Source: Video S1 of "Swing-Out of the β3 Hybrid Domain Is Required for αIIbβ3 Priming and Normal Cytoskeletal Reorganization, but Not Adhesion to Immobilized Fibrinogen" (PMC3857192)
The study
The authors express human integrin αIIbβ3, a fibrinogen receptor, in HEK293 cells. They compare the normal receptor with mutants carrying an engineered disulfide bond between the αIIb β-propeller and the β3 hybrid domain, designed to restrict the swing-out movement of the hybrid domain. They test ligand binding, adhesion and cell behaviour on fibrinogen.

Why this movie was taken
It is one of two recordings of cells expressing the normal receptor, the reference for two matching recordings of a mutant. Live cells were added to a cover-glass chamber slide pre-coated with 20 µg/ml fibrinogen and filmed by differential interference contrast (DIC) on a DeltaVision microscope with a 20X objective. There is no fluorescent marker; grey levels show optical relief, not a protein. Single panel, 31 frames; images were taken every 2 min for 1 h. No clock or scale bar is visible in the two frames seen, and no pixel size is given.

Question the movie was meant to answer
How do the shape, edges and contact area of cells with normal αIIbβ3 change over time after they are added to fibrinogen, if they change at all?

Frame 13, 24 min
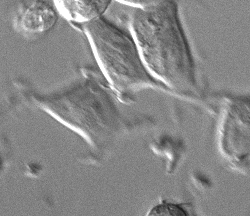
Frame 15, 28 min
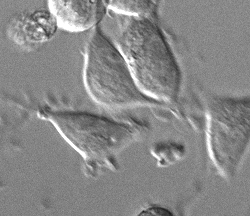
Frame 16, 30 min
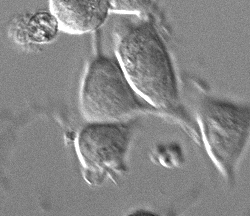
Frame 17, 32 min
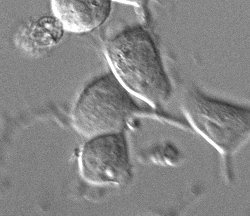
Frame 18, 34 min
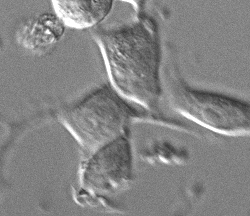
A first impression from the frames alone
Two spread cells change places by turning about each other. Seen: at 24 min the lower-left cell lies to the left of and below the central cell. By 30-32 min it is directly below, by 40-46 min it lies to the lower right, and at 56-60 min it is still on that side. The line joining the two bodies has turned by roughly a right angle (rough estimate by eye), counterclockwise in the view, while both kept recoiling and re-spreading. The notes treat corner loss, overlap and recoil as local adhesion failure and do not mention this net exchange. Inference: the spread-recoil cycles may be steps of active crawling, with each cell advancing into ground its neighbour has just left (the central cell enters the vacated space at 30 min). Cell pairs on confined adhesive areas are known to rotate; here nothing visibly confines them. A single pair cannot show a preferred handedness.

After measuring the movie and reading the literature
Two neighbouring cell pairs turn around each other
In two of five touching cell pairs filmed on fibrinogen, the cells turned a quarter turn or more around each other, but only one pair truly swapped places, and the cause was not tested.

First, what speaks against the claim. The pair in this movie made a quarter turn, not an exchange, and a sign-flip test does not separate it from wandering (P=0.11). Nuclear tracking, the test that the first reader named, cannot be run on DIC.

I outlined both cells in every frame from 24 to 60 min. The line joining them turned from 240 to 331 degrees, net 91 degrees anticlockwise, with backward steps at 46-48 and 54-58 min. The right angle is real. The lower-left cell ended about 20 px from its start; the central cell did most of the moving. It stays the darker cell in 12 of 13 frames checked through the overlap, and the coarser in 10 of 13, so an identity swap is unlikely but not excluded.

Across both normal movies I judged five pairs. Two turned 90 degrees or more net. One of them, the right pair of Video S2, truly exchanged sides: about 200 degrees clockwise, with one cell identified by its vacuole in 19 frames. The others turned 37 and 15 degrees and about 70 degrees net by eye, after a larger swing that partly returned. All three S1 pairs went anticlockwise and both S2 pairs clockwise. They share cells or strands, so they are not independent and allow no claim about handedness. Two mutant pairs only wandered (-13 and +20 degrees), but those cells stay mostly round, so receptor dependence is untested.

The mechanism is inferred. The central cell did move onto ground the other had left: 72% of its 34-min footprint. The lower-left cell's gains at 38-46 min were 75-92% former central-cell ground, an upper bound because the cells overlap; before that its share was 0%. The central cell's drop at 28-32 min coincides with loss of its upper tether, so recoil or a pull from the cluster may explain it as well as crawling. In S2 the neighbour moved further around the vacuole than the vacuole turned, which fits sliding rather than rigid rotation, if the vacuole is a fair marker.

The source paper uses these movies for spreading and the round mutant shape; I found no mention of neighbours turning (figures). The behaviour is known in kind. Scarpa and colleagues state that colliding cells on open surfaces can rotate while in contact, and describe walk-past; a model links the two; hair-cell pairs invert in vivo; free epithelial colonies rotate without confinement. What remains is two measured pairs in another cell type on fibrinogen.

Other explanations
Probabilities for the main driver, with 65% for the best reading. (1) Passive pull by tethers and other cells of the cluster, ~20%: strands join the pairs to neighbours, C recoils when its tether goes, and turning shares one sense within each movie; against: in S2 the moving cell has active edges on its leading side. (2) Uncoordinated wandering of pair angles, ~10%: S1 pair P=0.11, and 3 of 5 normal pairs turned less than 90 deg net; against: S2 right pair P about 0.001, but that pair was picked after viewing, its steps are correlated and two intervals are 4 min. (3) Coherent rotation of a coupled doublet, ~4%: no full turn; S2 stays near -180 deg from 40 to 54 min and the cells separate. (4) Identity swap in S1, ~1% as main cause (about 5% as an error at frames 25-28). Rejected: stage drift or focus, because translation cannot change the angle. Medium flow may explain the 51-65 deg wandering of round mutant cells, not tested.

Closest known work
Nearest: PMC3773336 (opened; Scarpa 2013), neural crest collisions: on 2D substrates cells 'do not instantly separate upon collision and can rotate while in contact'; walk-past described. Same: unconfined touching cells turn or pass. Left as new: only the cell type and substrate (HEK293 with alphaIIbbeta3 on fibrinogen) and measured angles in two pairs. PMC5161303 (opened): model; walk-past begins with motion that 'resembles the rotational movement of cell pairs'; it occurs on stripes and is rare (~2% of the experiments fitted). PMC10259515 (opened): hair-cell pairs invert by up to 180 deg in zebrafish, cutoff 90 deg; reviews in vitro pair rotation and the stated need for confinement. PMC9943890 (opened): free T84 colonies rotate without confinement, both senses equally likely; many-cell clusters over hours. PMC4205601 seen only as a citation, not opened.

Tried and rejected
Full exchange in S1. Stage drift as cause. Fixed handedness: not shown; S1 pairs anticlockwise, S2 pairs clockwise. Rigid doublet rotation. Mutants as proof of receptor dependence: unmatched. S2 left pair outlined: not done, overlap too deep at 38-50 min, judged by eye. Could not be run: nuclear or two-colour tracking, traction or adhesion imaging, spread mutant pairs, replicate movies beyond two. Outlines by one annotator who knew the claim; no automatic segmentation.

